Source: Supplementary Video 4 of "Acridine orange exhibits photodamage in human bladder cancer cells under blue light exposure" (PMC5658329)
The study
Acridine orange (AO) is a dye that collects in acidic organelles and can act as a photosensitizer. The authors stain human bladder cancer lines (5637, T24) and SV-Huc-1, an SV40-immortalized human uroepithelial line used as the non-cancer comparison, expose them to blue LED light, and follow viability and growth.

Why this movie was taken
It is one of three matching movies, one per cell line; this one is SV-Huc-1, as the printed label says. Left panel, "Control": cells without AO-PDT. Right panel, "AO-PDT": 1 µg/ml AO for 30 min, then 30 s of blue light, with the medium refreshed. The images are grey, without a fluorescent marker, from a CytoSmart live-cell imager. The two recordings were synchronized and joined into one frame. Monitoring lasted 36 h, with images every 15 min; the exact real time per movie frame is not given. No clock or scale bar is visible in the frames supplied.

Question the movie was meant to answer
How do the shape, number and coverage of SV-Huc-1 cells compare over time with and without AO-PDT?

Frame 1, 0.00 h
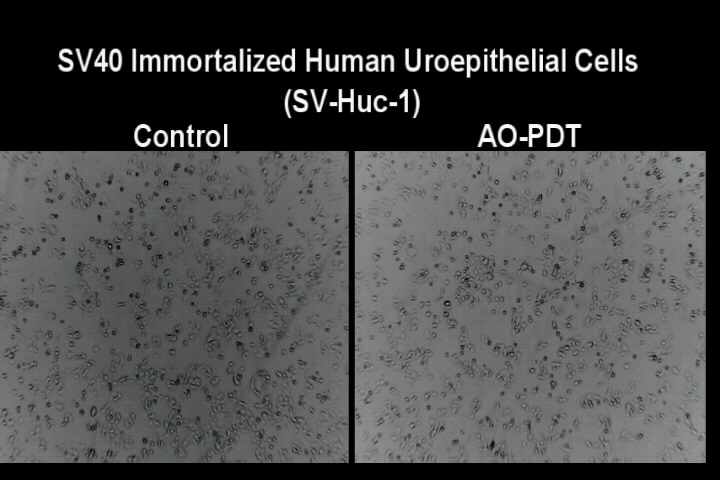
SV-Huc-1 cells are human uroepithelial cells kept dividing by SV40, whose large T antigen disables p53 and Rb. In culture, such cells normally grip the substrate through integrins, flatten, crawl, round up briefly to divide, and gradually join into an epithelial sheet. The experiment asks whether AO plus blue light interrupts that cycle. AO is a weak base that crosses membranes uncharged and becomes trapped by protonation in lysosomes and other acidic compartments. Light-excited AO can generate reactive oxygen species there, and in other cells such damage can rupture lysosomes, release cathepsins and lead to death. How much a cell suffers should depend on its dye load and its capacity for repair.

At this first time point, both populations are subconfluent, with single cells and small clusters separated by bare substrate into which they could spread. Each contains compact, rounded cells, which refract strongly, alongside fainter, elongated cells that are probably attached and partly spread. Rounded cells could be incompletely spread, mitotic, loosely attached or dying; one unlabelled frame cannot distinguish these. The treated cells have presumably already been illuminated, yet they show no clear difference in shape or coverage from the control, so any injury is not yet evident at this resolution. The similar starting densities make later divergence informative.

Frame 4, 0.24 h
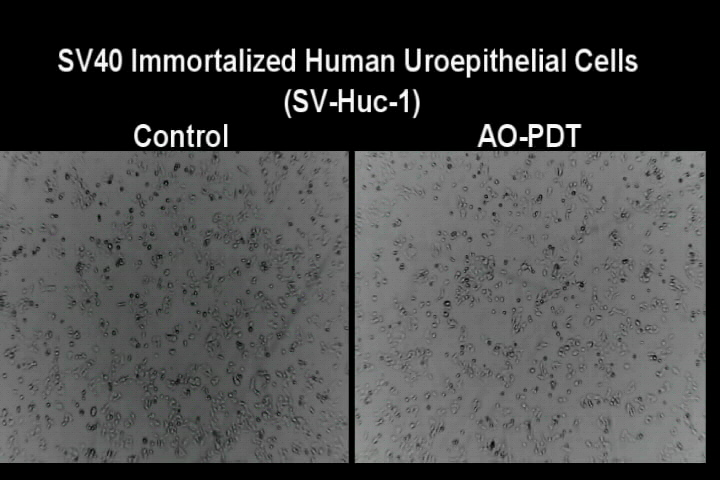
Neither SV-Huc-1 population visibly changes over this interval. In both, the same single cells and clusters keep their positions and outlines, and no cell can be seen dividing, detaching, spreading or breaking up. With real images taken only every 15 min, this stretch may hold little more than one exposure repeated, so the stillness cannot be read as arrested motility.

For the treated cells, it does argue against immediate mass lysis or detachment, since their number and coverage still match the first frame. That says little about hidden injury: photo-oxidation of lysosomal membranes would happen during the light exposure itself, whereas its effects on adhesion, the cytoskeleton and survival often take hours to alter cell shape in other cultured cells. Treated cells could therefore be damaged, repairing or largely unaffected and look the same here. The rounded cells remain unexplained, because none has yet flattened, divided or fragmented.

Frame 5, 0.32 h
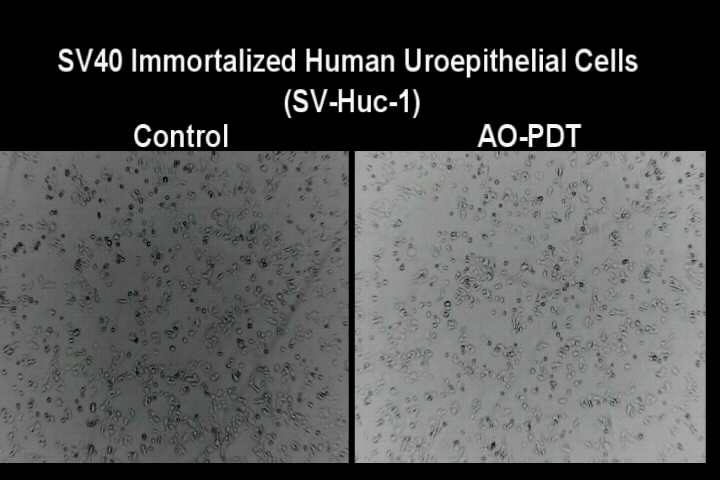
Most SV-Huc-1 cells in both populations stay attached where they were, with at most slight local reshaping. In the treated culture, the large cluster and most of the isolated rounded cells can be matched one to one with the previous frame. A few elongated cells at the edges of small clusters look slightly altered in outline or spacing. Such small adjustments would fit protrusions being extended and withdrawn as actin and integrin adhesions turn over, but they are near the limit of what this resolution can show.

Many treated cells look less dark, but the bare substrate brightens with them, so this probably reflects illumination rather than rounded cells flattening or losing their contents. I see no clear division, wave of blebbing, or loss of coverage in either population. AO-PDT has therefore not yet caused obvious collapse of adhesion, though lysosomal damage or a slowed cell cycle would remain hidden here.

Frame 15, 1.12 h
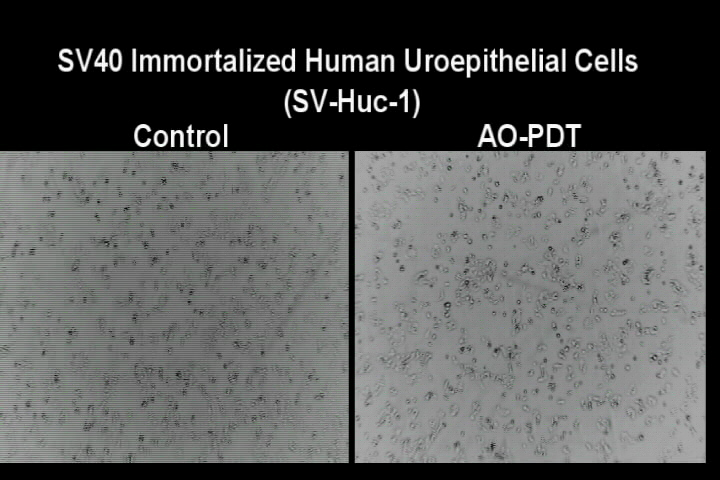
Both SV-Huc-1 populations keep their arrangement over this interval, and no treatment difference can yet be read from cell shape. In the control, linked chains of elongated cells stay sharply outlined for most of the interval, so their adhesions and cell-cell contacts are holding. They seem to pale only at the very end, when the field brightens and two exposures are interlaced. Spreading through actin-driven lamellipodia would thin a cell and weaken its outline, but a fade that arrives with the illumination change is poor evidence for it. A small shift of the whole control field is also not crawling.

Treated cells keep their number and coverage. The large cluster persists, and most outlines remain open ovals beside a minority of compact, strongly refracting cells. I see no blebbing, fragmentation or mass detachment. AO trapped in lysosomes could have been photo-oxidized during the light exposure without yet reaching adhesion or the cytoskeleton, so damage under repair, delayed injury and little injury all fit.

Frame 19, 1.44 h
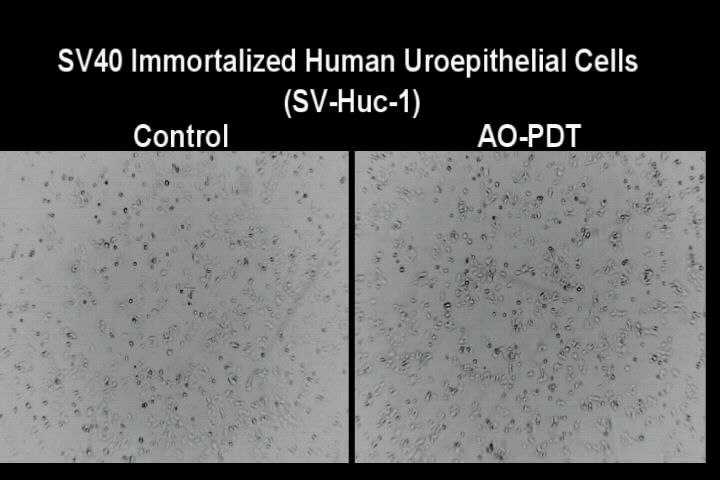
Both SV-Huc-1 populations remain attached and subconfluent, with no secure treatment-related difference in coverage. In the control, pale oval cells lie beside scattered compact, strongly refracting cells, and the elongated chains are harder to follow than at the start. Some chain cells may be flattening, which would thin them and weaken their outlines, but the background brightens abruptly at the same time, so spreading cannot be separated from illumination.

Treated cells keep their large cluster, chains and overall coverage, without visible mass detachment or fragmentation. Above and to the right of the cluster, two oval cells now lie side by side, and one of them starts to take on a darker, sharper rim, which suggests that it is rounding. Elsewhere adhesions are holding, whatever AO and light did to the lysosomes. Sublethal damage under repair, injury that has not yet reached the cytoskeleton, or little injury at all would each fit. Compact cells persist in both cultures, so rounding alone cannot be credited to AO-PDT; some may be weakly attached or dying cells present from the start.

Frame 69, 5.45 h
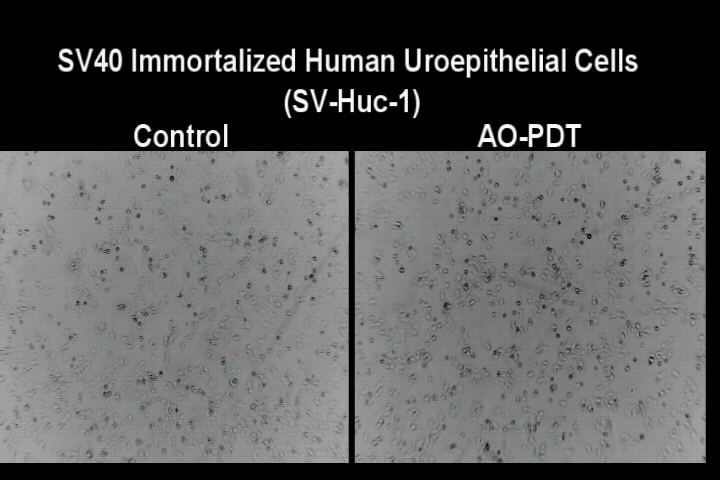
A minority of treated SV-Huc-1 cells are rounding into compact, strongly refracting bodies, while most neighbours stay attached as open ovals. In the upper part of the treated culture, one cell of a closely apposed pair becomes a sharp-rimmed sphere by about 1.8 h and is still spherical at the end, more than three hours later. Two cells beside it shrink to small dark bodies by about 3.4 h, and several scattered cells also compact. Mitotic rounding usually resolves within about an hour, so such persistence fits stress-induced retraction, a stalled mitosis or early death better. Lysosomal oxidation by AO could drive this, but nothing here reports on lysosomes.

Control cells also include compact ones, and many shift or change outline in small steps without a common direction, which would fit crawling and changes in spreading. Treated clusters remain matchable almost cell for cell, so treated motility is probably lower. Neither population shows mass detachment or a clear gain in coverage, so visible injury is limited to a minority of cells.

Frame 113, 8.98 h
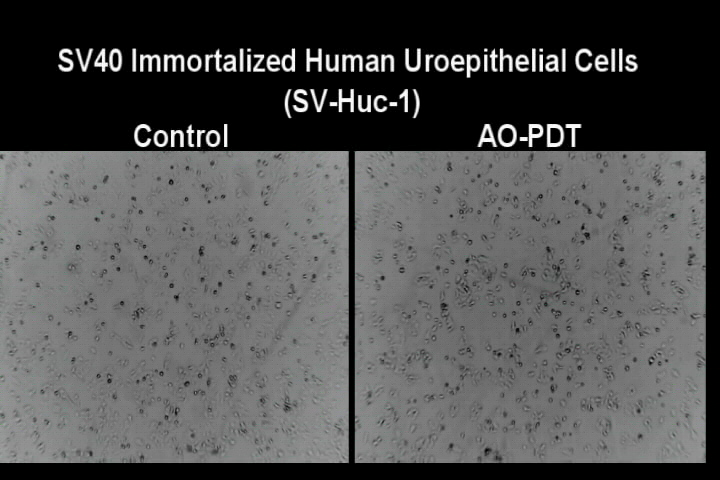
A treated SV-Huc-1 cell that had stayed spherical for more than six hours now loses its round shape. The sphere above and to the right of the large treated cluster holds until about 8.3 h, then becomes irregular and lobed by the end of the interval. Blebbing of a dying cell, a delayed and abnormal division, or partial re-spreading would each look like this at this resolution. Most treated cells around it keep their places. Several in and around the large cluster take on more elongated, irregular outlines, so their cytoskeleton and adhesions can still remodel. I see no wave of fragmentation or detachment.

Control cells are more mobile. Two strongly refracting cells near the upper edge hold position and shape throughout, but many other compact cells shift by a fraction of a cell diameter per hour in no common direction, or fade where they lie. Crawling and changes in flattening fit this better than free floating, though loose attachment of some cells is possible. Prolonged rounding also occurs in control cells, so it is not specific to AO-PDT.

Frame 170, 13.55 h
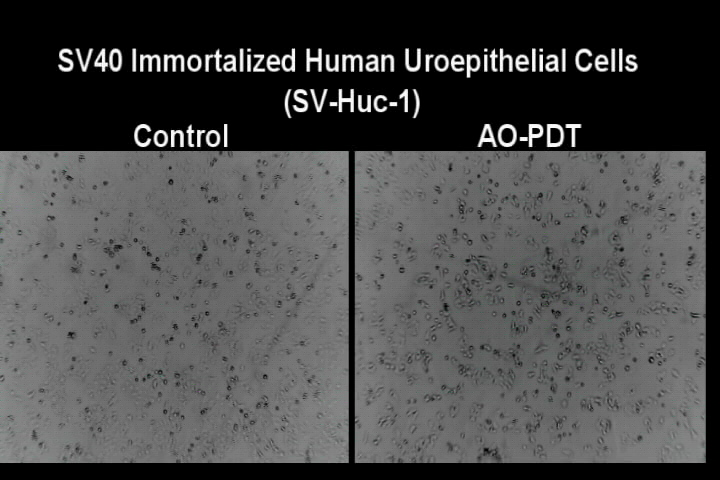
Compact control SV-Huc-1 cells gather into a tight group left of centre, and fine outlines begin to occupy open substrate in the lower part of the culture. The group assembles after the middle of the interval and persists to its end. Crawling cells that meet and stick, as E-cadherin allows in other epithelia, or weakly held cells moving together could form it. Near the upper edge, two refracting cells still have not moved. Lower down, small pale outlines appear between the compact cells by about 13.5 h where smooth substrate was visible before. They are probably thin, spreading cells, and the first sign that the control is gaining coverage.

Treated cells mostly keep their places, and many show open oval outlines. The lobed cell above and to the right of the large cluster changes further, into several small dark and bright parts by about 11 h. Fragmentation or daughter-like pieces are both possible. I see no wave of death, and the spaces between treated clusters stay smooth.

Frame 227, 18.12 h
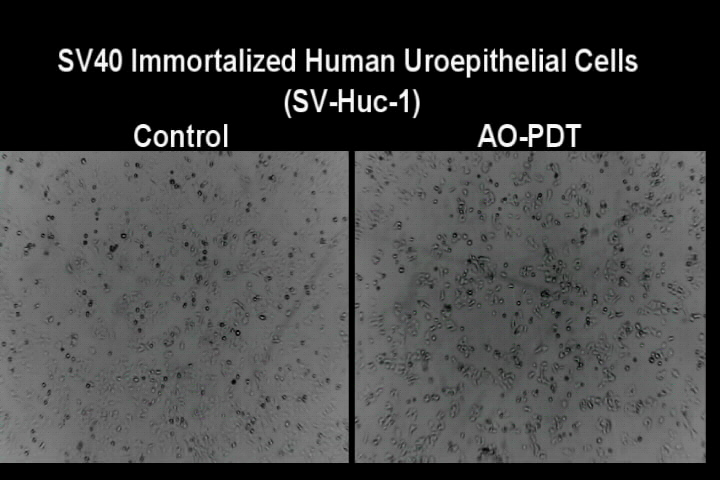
Control SV-Huc-1 cells are spreading across the lower part of their culture, while treated cells largely hold their ground. Small, closely spaced pale outlines now fill much of the formerly smooth substrate there, which would fit flattened cells joining into an epithelial layer by crawling and perhaps dividing. Contrast is too low to count them. Among them, compact cells keep changing neighbours. The group left of centre tightens early into a small dense clump and then stays put, the chain to its right breaks up, and another small group disappears. Movement, flattening or detachment could each remove a compact cell from such a group. One dark cell in the upper control stays rounded throughout, far too long for ordinary mitosis.

Treated clusters remain recognizable, with many open oval cells among compact ones and smooth gaps between clusters. I see no wave of fragmentation or loss of coverage, so photodamage, if present, has not broken adhesion across the population. Reduced spreading after AO-PDT is becoming plausible, but I cannot follow individual divisions well enough to compare growth.

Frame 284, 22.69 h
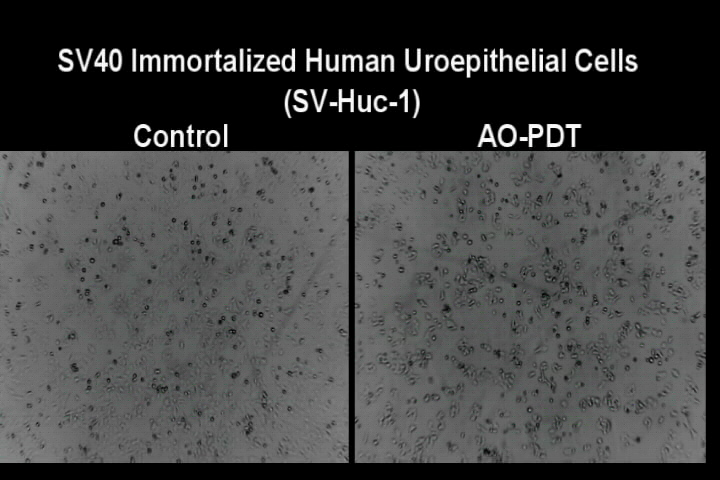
The control SV-Huc-1 layer extends and grows denser in its lower part, while treated cells stay almost fixed. Fine pale outlines now reach farther up between the compact cells. Their pattern changes within hours, as it would in a living, rearranging layer, and a static deposit would not do this. The dense clump left of centre loosens early, and compact cells regroup lower down and along the right side. Their shifts are small and undirected, and some fade in place, so crawling over or within the layer, flattening and loose attachment may all contribute. Such brief associations are not mature cadherin junctions.

Most treated cells in the central cluster and the chains below it can be matched with the previous interval, although outlines within clusters still change slowly. One cell just below and right of the cluster turns from an open oval to a compact dark body and stays so, perhaps retracting or dying. AO-PDT could have slowed actin and adhesion turnover without detaching cells. I see no wave of death in the treated culture.

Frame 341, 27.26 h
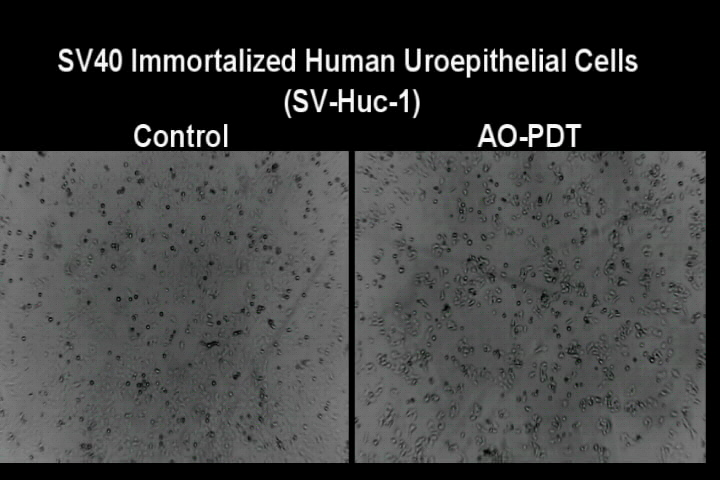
Compact control SV-Huc-1 cells keep changing partners above a layer of fine, probably spread cells, while the treated cells remain anchored. The layer now fills most of the lower control, where little smooth substrate is left. On it, the group low and left of centre loosens, and a tight cluster of round cells reappears near there by the end. Such reversible grouping argues against stable cadherin junctions among the round cells. Crawling, rounding and loose attachment could each contribute. A dark, elongated, irregular body also appears abruptly right of centre in the second half of the interval and then stays put, shortening slightly. It could be aggregated or dying cells that settled there, but its sudden arrival makes gradual spreading of a resident cell unlikely, and it might not be cellular.

Treated clusters and chains remain matchable almost cell for cell, with many open oval outlines, smooth gaps and no visible loss of coverage. Their attachment has outlasted any initial photodamage, but attachment does not show that every cell is alive or cycling.

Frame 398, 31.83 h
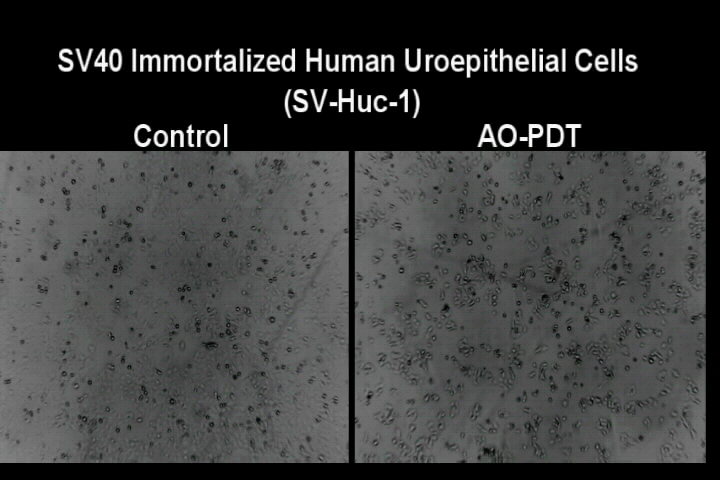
Control SV-Huc-1 cells remain active, and one or two show a sequence that could be division. Left of centre, a compact round cell persists for about an hour, elongates near 28.5 h, forms a doublet by about 29.5 h, and the doublet then flattens into pale outlines. Rounding, cleavage and re-spreading would look like this; a second cell moving alongside and both then flattening could look the same. A nearby round cell elongates and fades at a similar time. Elsewhere the tight cluster low and left of centre compacts further, then breaks up, and three or four round cells come together near the centre by the end. One strongly refracting cell stays fixed while its companions leave, so cells differ in how firmly they are held. The dark irregular body right of centre also stays put.

Treated clusters and chains still match almost cell for cell, with open oval outlines and smooth gaps. I see no late wave of detachment or fragmentation. That shows continued attachment, but photodamaged cells can stay attached after they die, so survival is not established. I found no comparable division-like sequence there.

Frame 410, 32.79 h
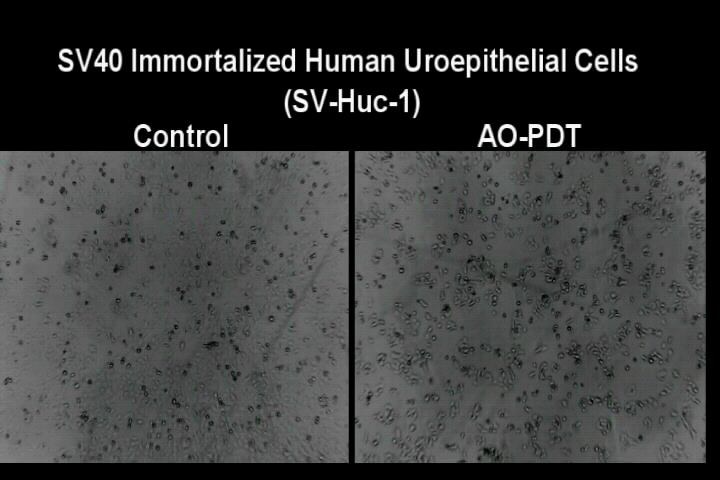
Control SV-Huc-1 cells continue to exchange neighbours, while the treated cells stay in place. The small central control group spreads apart by the end, so its members were not bound by lasting junctions. Just above it, a compact cell that stood alone gains a companion early in the interval, and the two remain side by side with a gap between them. Division could produce such a pair, but I see no elongating mother or cleavage furrow, so a neighbour moving in or rounding up is at least as likely. Several strongly refracting cells and the dark irregular body do not move, which rules out a shift of the whole field and shows that cells differ in how firmly they are held. Fine outlines of the probable spread layer persist below.

Treated clusters and chains match cell for cell, with no visible detachment or fragmentation. One more hour of stable coverage fits continued adhesion after AO-PDT but adds nothing about whether these cells are cycling.

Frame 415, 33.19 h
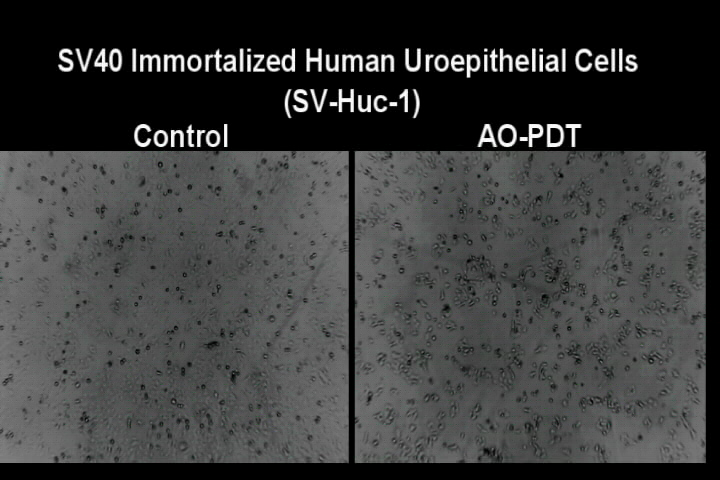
Control SV-Huc-1 cells continue to trade neighbours, while the treated cells remain anchored. The small central control group is no longer recognizable, and single compact cells now lie scattered around its former place. They have moved apart over short distances and in different directions, which would fit slow crawling or loose attachment; protrusions are too fine to see here. The dark irregular body nearby stays fixed, so the whole field has not shifted.

Treated clusters and chains match cell for cell. In one small group toward their right side, a cell may become slightly darker and more compact and stay that way, but the change is close to the limit of resolution. Retraction, early mitotic rounding or a small focus change could each produce it, so it is weak evidence for late injury. With only one or two new exposures in this interval, the stable treated coverage shows continued adhesion and leaves proliferation unresolved.

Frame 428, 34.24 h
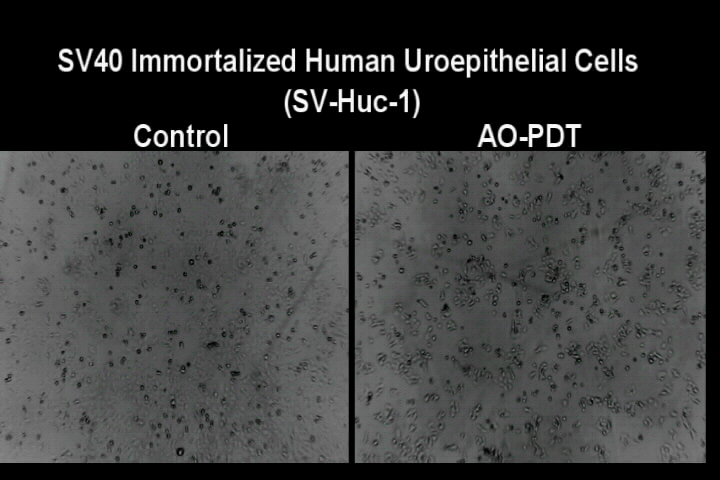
Two control SV-Huc-1 cells now stand out as larger, strongly refracting spheres, and mitotic rounding is a good candidate in at least one. In the upper centre, faint pale outlines are all that occupies the spot early in the interval. An open, dark-rimmed oval appears there at about 33.6 h and becomes a smooth sphere by 33.8 h, which stays to the end. Another sphere appears abruptly near the lower edge around midway and also stays. A cell entering mitosis rounds up as its cortical actomyosin stiffens and osmotic pressure rises, and it would change from a flat outline to a sphere in this way. Neither sphere divides here, so a moving cell that settled or a swollen dying cell remains possible. Smaller compact cells around them keep changing neighbours.

Treated clusters and chains still match almost cell for cell, without detachment, fragmentation or comparable new spheres. Their adhesion persists, but two uncertain control cells cannot show that AO-PDT has slowed division.

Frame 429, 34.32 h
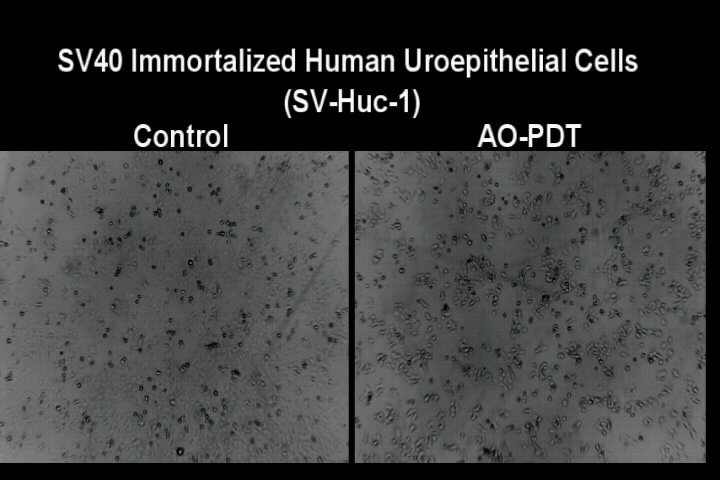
Treated SV-Huc-1 cells remain anchored over this short interval: clusters, chains and scattered compact cells match almost one to one, with no detachment, blebbing or fragmentation. A few outlines look slightly crisper or fainter, but that is within the variation between exposures. With one new exposure, this adds nothing about repair or cycling.

In the control, some small compact cells have shifted or changed neighbours again. Both large spheres persist. The upper central one keeps its sharp rim and its size, with a small neighbour or bulge now touching its lower side, and it shows no furrow or pair of daughters. About half an hour of smooth rounding is still within the length of an ordinary mitosis, so that reading stands, although a swollen dying cell could look the same. The lower sphere keeps its place and size and is equally ambiguous. Two cells cannot establish a difference in division between the cultures.

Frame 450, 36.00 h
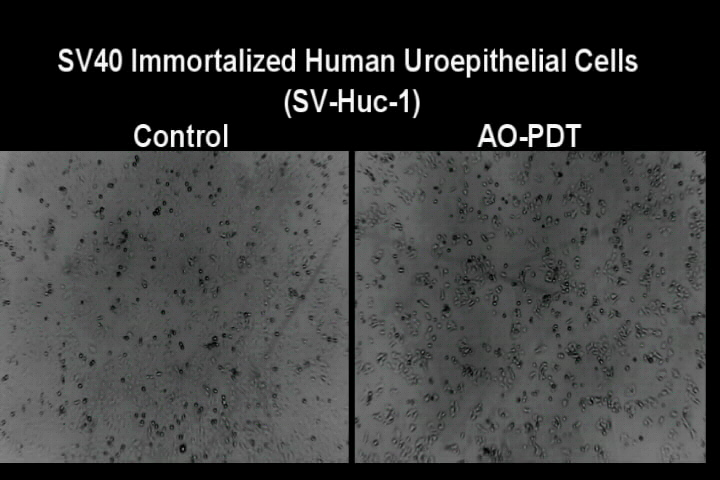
A rounded control SV-Huc-1 cell may complete division in the last hours, while treated cells end the recording nearly in place. In the upper centre, the control sphere stays smooth until about 35.0 h, becomes irregular and lobed by 35.6 h, and at 36 h two pale outlines lie side by side where it was. Mitosis followed by two re-spreading daughters would look like this; a blebbing cell beside a neighbour is the main alternative. The lower sphere persists without dividing. Other compact cells regroup left of upper centre. Fine outlines between the round control cells probably mark a layer of thin, spread cells, so the true control coverage is likely to exceed what the round cells suggest.

Treated clusters match nearly cell for cell. A short row below the large cluster darkens slightly, perhaps by retracting. Most treated cells keep open outlines, and clear gaps remain between clusters. They could be surviving but arrested, or partly dead and still attached. Slower spreading and motility after AO-PDT are well supported; growth inhibition is plausible but unproven.

